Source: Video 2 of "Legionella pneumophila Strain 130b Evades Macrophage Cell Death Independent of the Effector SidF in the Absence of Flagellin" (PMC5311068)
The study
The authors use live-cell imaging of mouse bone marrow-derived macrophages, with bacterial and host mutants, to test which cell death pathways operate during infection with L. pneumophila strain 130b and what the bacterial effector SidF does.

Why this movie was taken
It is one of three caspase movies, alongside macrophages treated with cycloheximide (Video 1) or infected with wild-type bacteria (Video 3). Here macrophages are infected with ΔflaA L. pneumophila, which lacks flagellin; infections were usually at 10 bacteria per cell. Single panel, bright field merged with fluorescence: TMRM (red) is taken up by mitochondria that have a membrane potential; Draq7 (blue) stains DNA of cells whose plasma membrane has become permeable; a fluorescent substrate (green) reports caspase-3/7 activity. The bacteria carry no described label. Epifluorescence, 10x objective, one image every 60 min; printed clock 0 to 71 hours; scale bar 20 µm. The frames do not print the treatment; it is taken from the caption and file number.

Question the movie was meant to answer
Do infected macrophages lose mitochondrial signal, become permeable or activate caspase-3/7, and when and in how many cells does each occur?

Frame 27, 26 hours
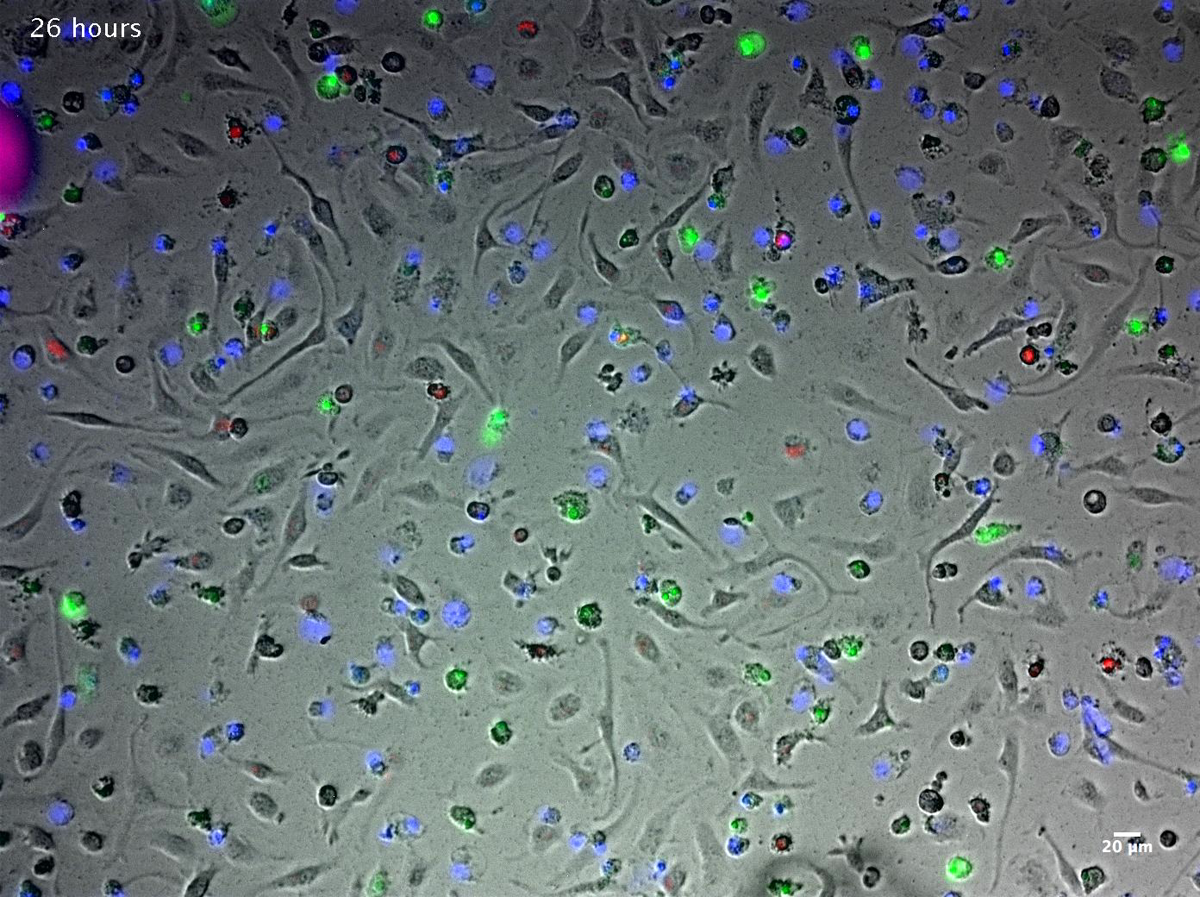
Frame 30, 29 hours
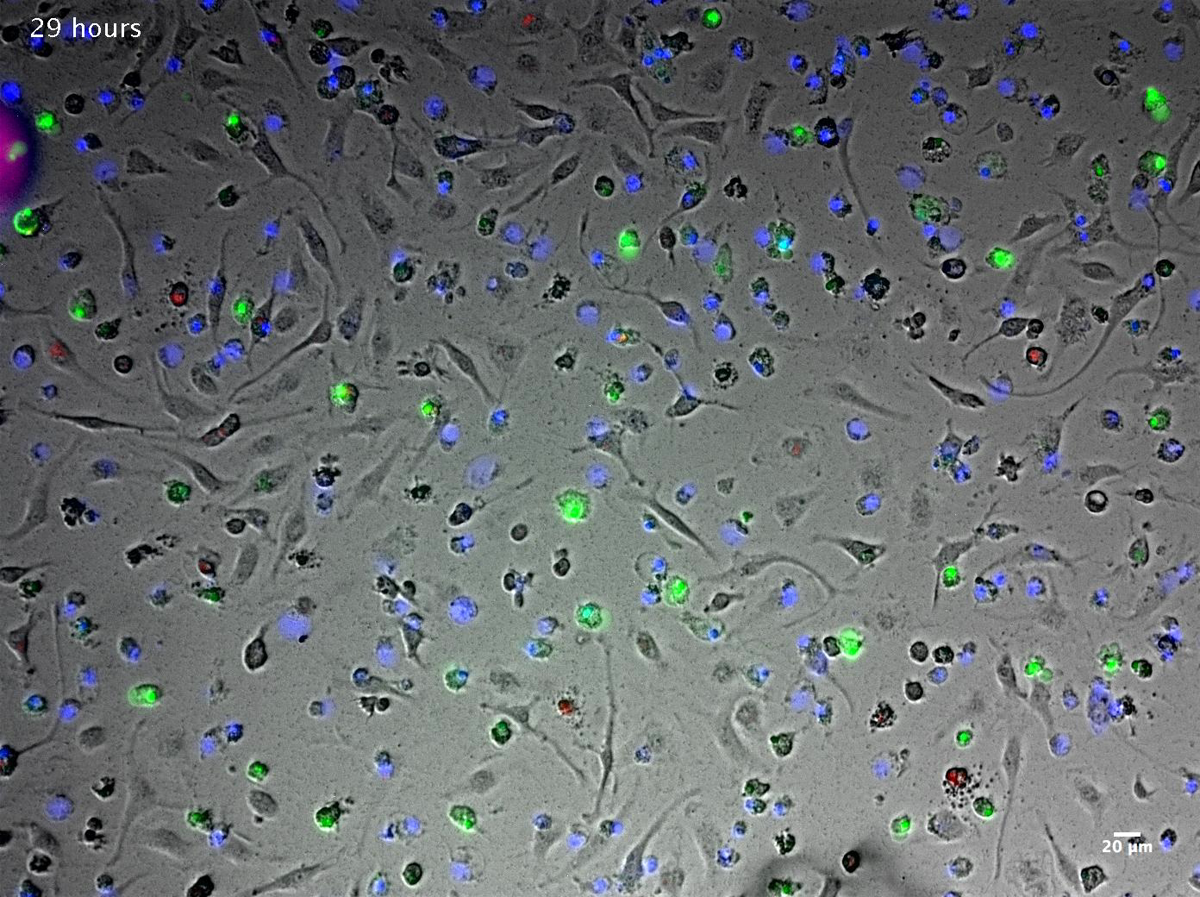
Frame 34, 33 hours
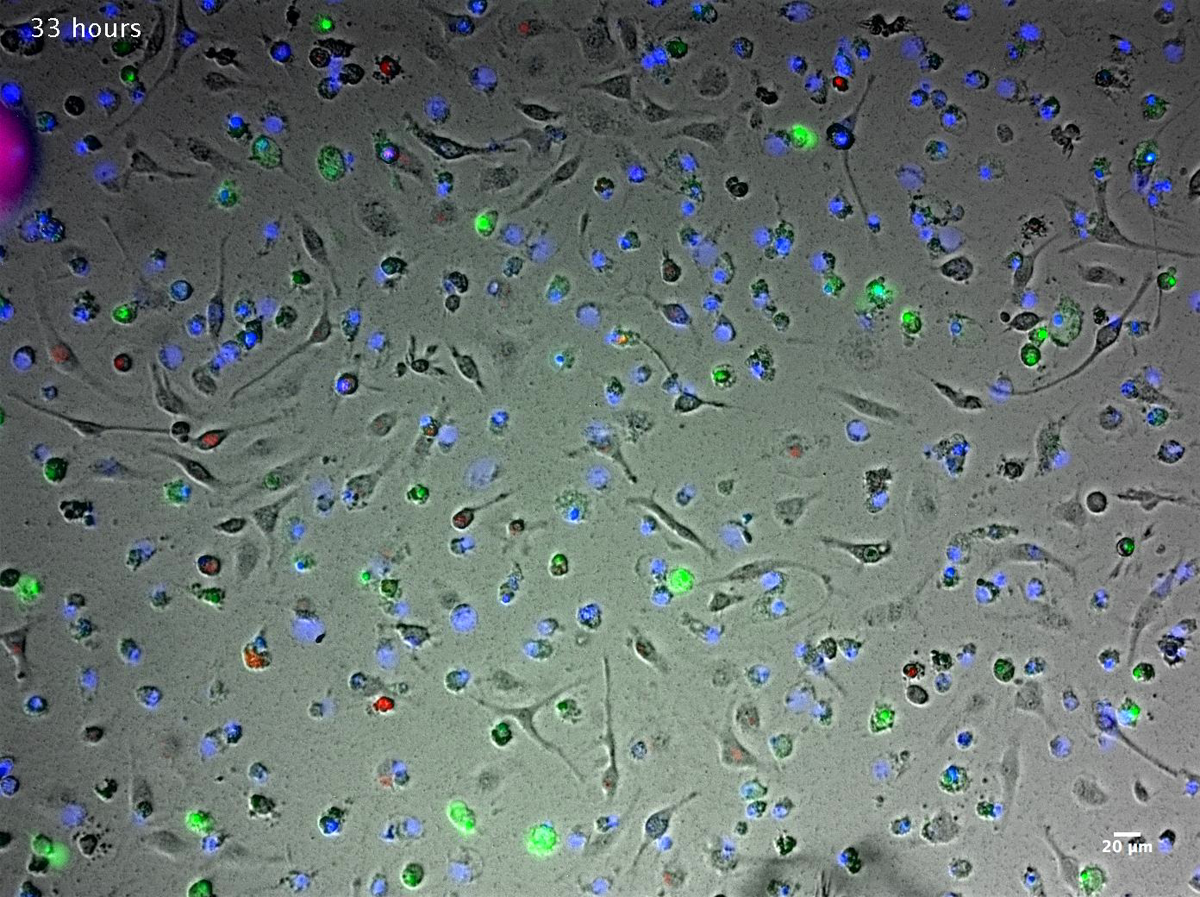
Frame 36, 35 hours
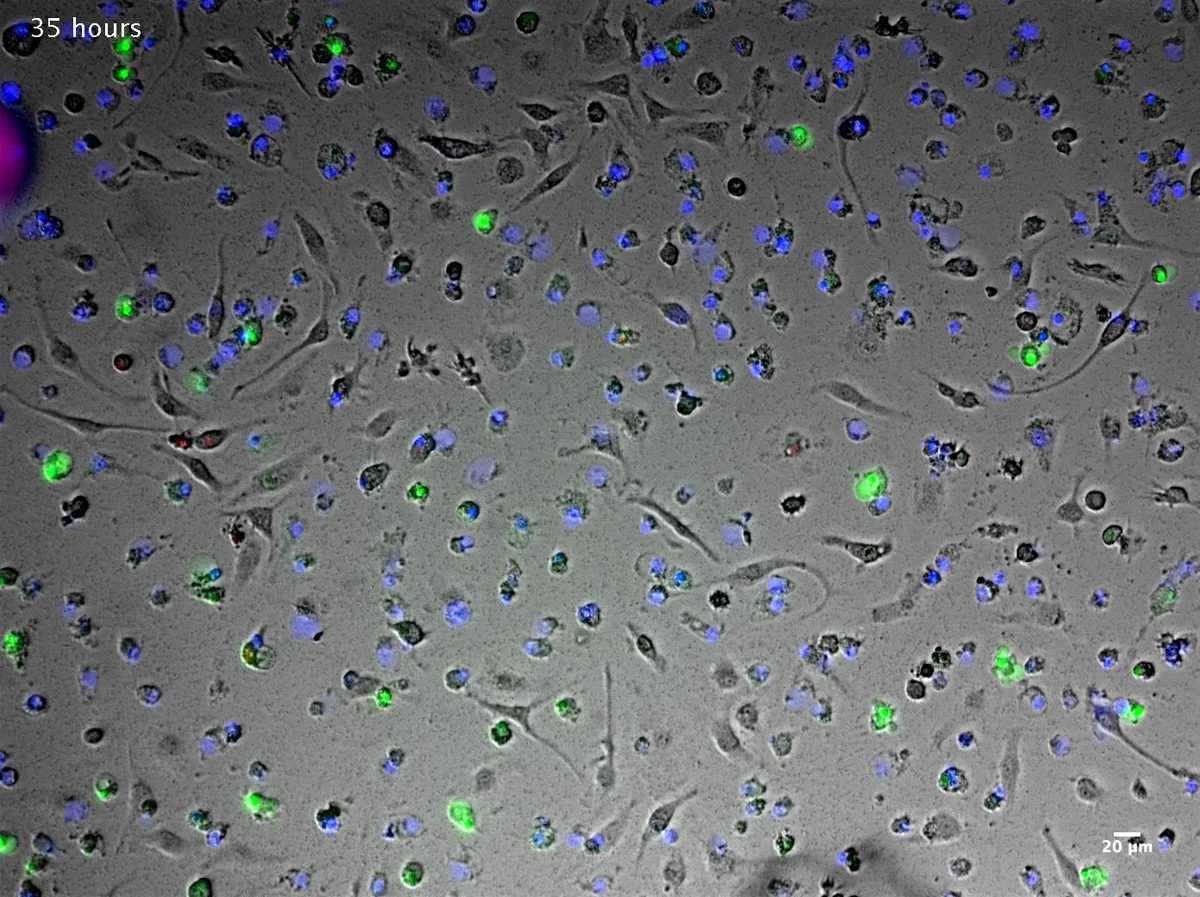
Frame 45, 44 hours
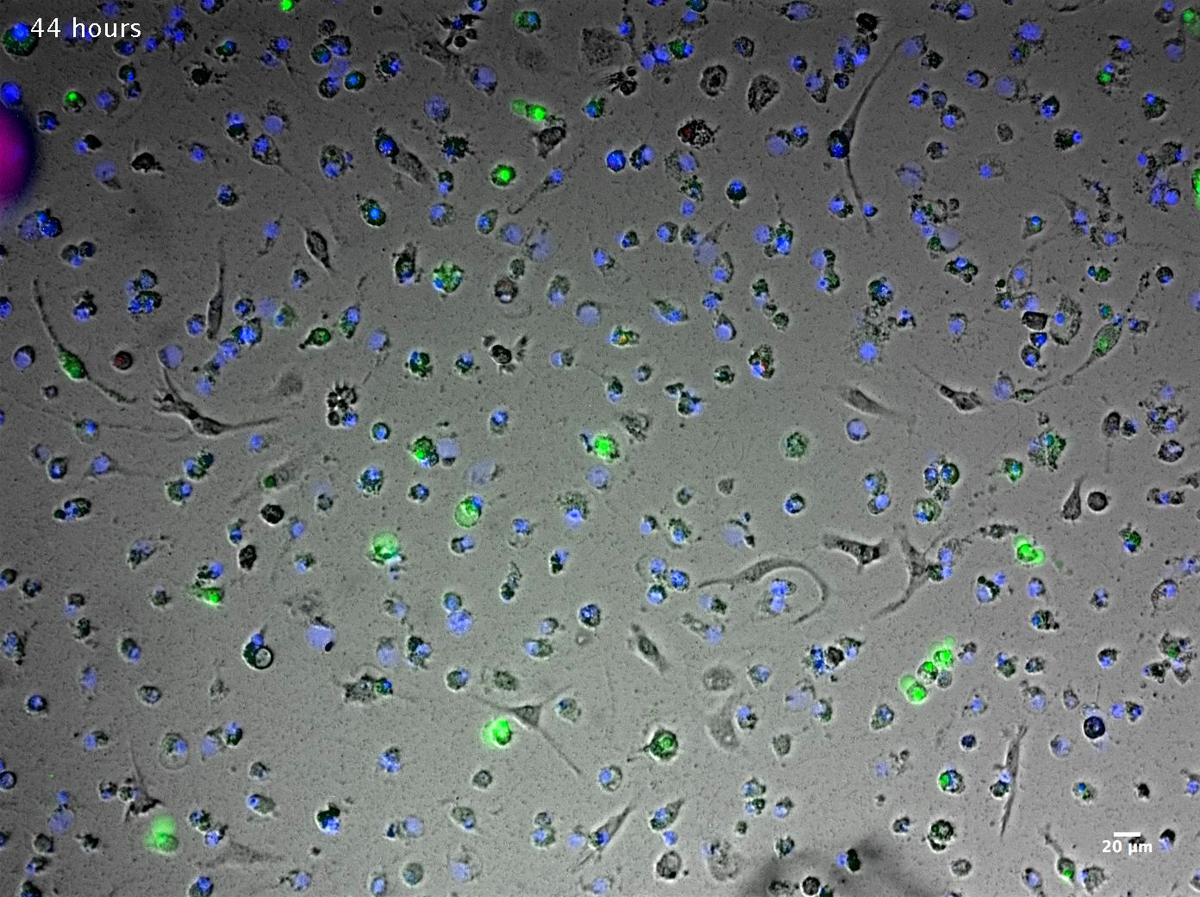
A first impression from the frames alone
Macrophages stay blebbed or fragmented for hours before any executioner-caspase signal. Seen: two adjacent cells look forked and dark by about 32-33 hours and stay lobed through 36 without substrate signal or Draq7. What are probably the same two are still together at 38, one with intense TMRM, and caspase signal is visible there at 40. A branched cell that broke up at 61 hours became caspase-positive only at 64. Known: classical apoptotic blebbing depends largely on caspase-3 cleaving ROCK1, so shape change should not come this far ahead. Inference: contractility may be driven upstream or independently, by Rho signalling, a bacterial effector, loss of adhesion or caspase activity below detection. The near-synchrony of neighbours could reflect a shared infection or lineage.

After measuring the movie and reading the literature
Infected macrophages break into lobes before caspase signal
Six hand-followed Legionella-infected macrophages contracted or pulled apart into lobes about 5 to 11 hours before a caspase-3/7 reporter lit up, but most sampled cells did not, and drug-killed cells without bacteria also change shape hours before the reporter.

Six hand-followed macrophages infected with flagellin-less Legionella changed shape about 5-11 hours before their caspase-3/7 reporter turned on. They are a minority: among 19 randomly chosen caspase-onset events in the movie only four led by 4 h or more, and the median was 2-3 h.

The clearest is the left cell of the named pair. It rounds up, then divides into a body and three or four satellite lobes joined by retraction fibres at 29 h. It reshapes hourly until 36 h, becomes a finely blebbed ball, flashes with TMRM at 38 h and is green from 39 h. During the lobed hours green was flat and Draq7 absent. Its neighbour contracted only at 33 h and was green at 39 h, so the onsets were staggered. A late cell was lobed from about 55 h, shattered at 61 h and was bright green at 64 h. Three other neighbours became lobed at 21-22 h and flashed red at 26-28 h; two were green by 29 h and the third later.

The sterile control counts against the first reader's inference. With cycloheximide, 7 of 17 events led by 4 h or more, and the two infections together gave 13 of 32, the same fraction. A lead of hours is thus no sign of infection, and reporter lag can explain the last 1-3 h.

What may differ is movement. Compared with its own corpse, a collapsed ΔflaA cell changed more between frames than a drug-treated one (p=0.007, n=6 and 10); wild type alone did not reach significance (p=0.08). By simple count, 5 of 19 ΔflaA, 8 of 13 wild-type and 2 of 17 drug-treated events moved; ΔflaA against drug is not significant (p=0.41). The movies also differ in focus and contrast.

Seen, then, is a two-stage death: slow lobing, then rapid fine blebbing with caspase signal. That the slow stage runs without executioner caspases is inferred. Its cause is untested: translation block, an actin-directed effector such as RavK, or faint caspase activity all fit. Infection of these individual cells is not shown either.

The paper counts blebbing cells (Fig 2B), plots caspase-positive cells and shows Q-VD death curves (Fig 6), but in what I read it never orders shape and caspase in single cells. Shape change ahead of caspase-3/7 signal is already reported in a retinal ganglion line, and beaded disassembly in monocytes. I found no report of the hours-long lobed state in Legionella infection. Needed next: caspase or ROCK inhibition with five-minute imaging and labelled bacteria.

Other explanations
1. Reporter lag or caspase activity below detection throughout. For: sterile cycloheximide cells lead by a median 3-5 h, 7/17 by 4 h or more. Against: green stays within about 6 grey levels while hand-followed cells keep moving for 5-9 h. About 35%.
2. Generic stress, such as translation block, shared by drug and infection (Legionella blocks host translation). For: similar leads; a few spiky or branched drug-treated cells. Against: paired movement measure. About 35%; compatible with the best reading.
3. Bacterial effector on actin or adhesion, e.g. RavK. Untested. About 15-20%.
4. Failed division or separate cells touching. May explain some two-part rows; not the left cell, where several lobes with fibres arise from one spread cell.
5. Tracking error, drift or splice: not for the hand-followed cells. Timing is no better than 1 h.

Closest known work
Nearest, opened: PMC2956638. Retinal ganglion line under pressure, single cells: shrinkage and neurite retraction significantly precede caspase-3/7 signal and coincide with calcium peaks. Same order; no bacteria, no macrophages. Left as new: a lobed, moving stage of several hours in infected macrophages.
PMC4490561, opened in part: UV-treated monocytes bleb from about 90 min and form beaded protrusions; similar shape, treated as apoptosis.
PMC5298343, opened in part: RavK cleaves actin and rounds cells on expression; possible mechanism.
PMC12239575, opened in part: translation-blocking effectors drive apoptosis in dendritic cells; less caspase cleavage in macrophages.
PMC10275475, opened: no match for blebbing or morphology.
PMC8087448 (abstract only): ROCK1 cleavage needed for forceful apoptotic contraction and blebbing. PMC6414319 (abstract only): dynamic and apoptotic blebbing differ in potential and caspase.

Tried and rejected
- Infection-specific lead time: rejected; drug-treated cells lead as long (4 h or more: 7/17 against 4/19 ΔflaA, p=0.28; pooled infections p=1.0).
- Raw frame similarity as proof of movement (0.70, 0.67 against 0.84): weakened, because the dead-cell baseline differs between movies; replaced by the paired measure.
- TMRM flash as infection-specific: 8/34 ΔflaA, 5/34 wild type, 0/34 drug (p=0.005 and 0.05), but display scaling differs and one drug-treated cell looks pink; not claimed.
- First measurement of the late cell was off-centre and missed it; repeated correctly.
- Simultaneous onset in the pair: rejected, onsets differ by 4-5 h though both turn green by frame 40.
- All caspase-positive cells having this stage: rejected; several go from spread to green in 0-2 h.
- Drift or splicing: none seen apart from display-scale shifts and a blank last frame.

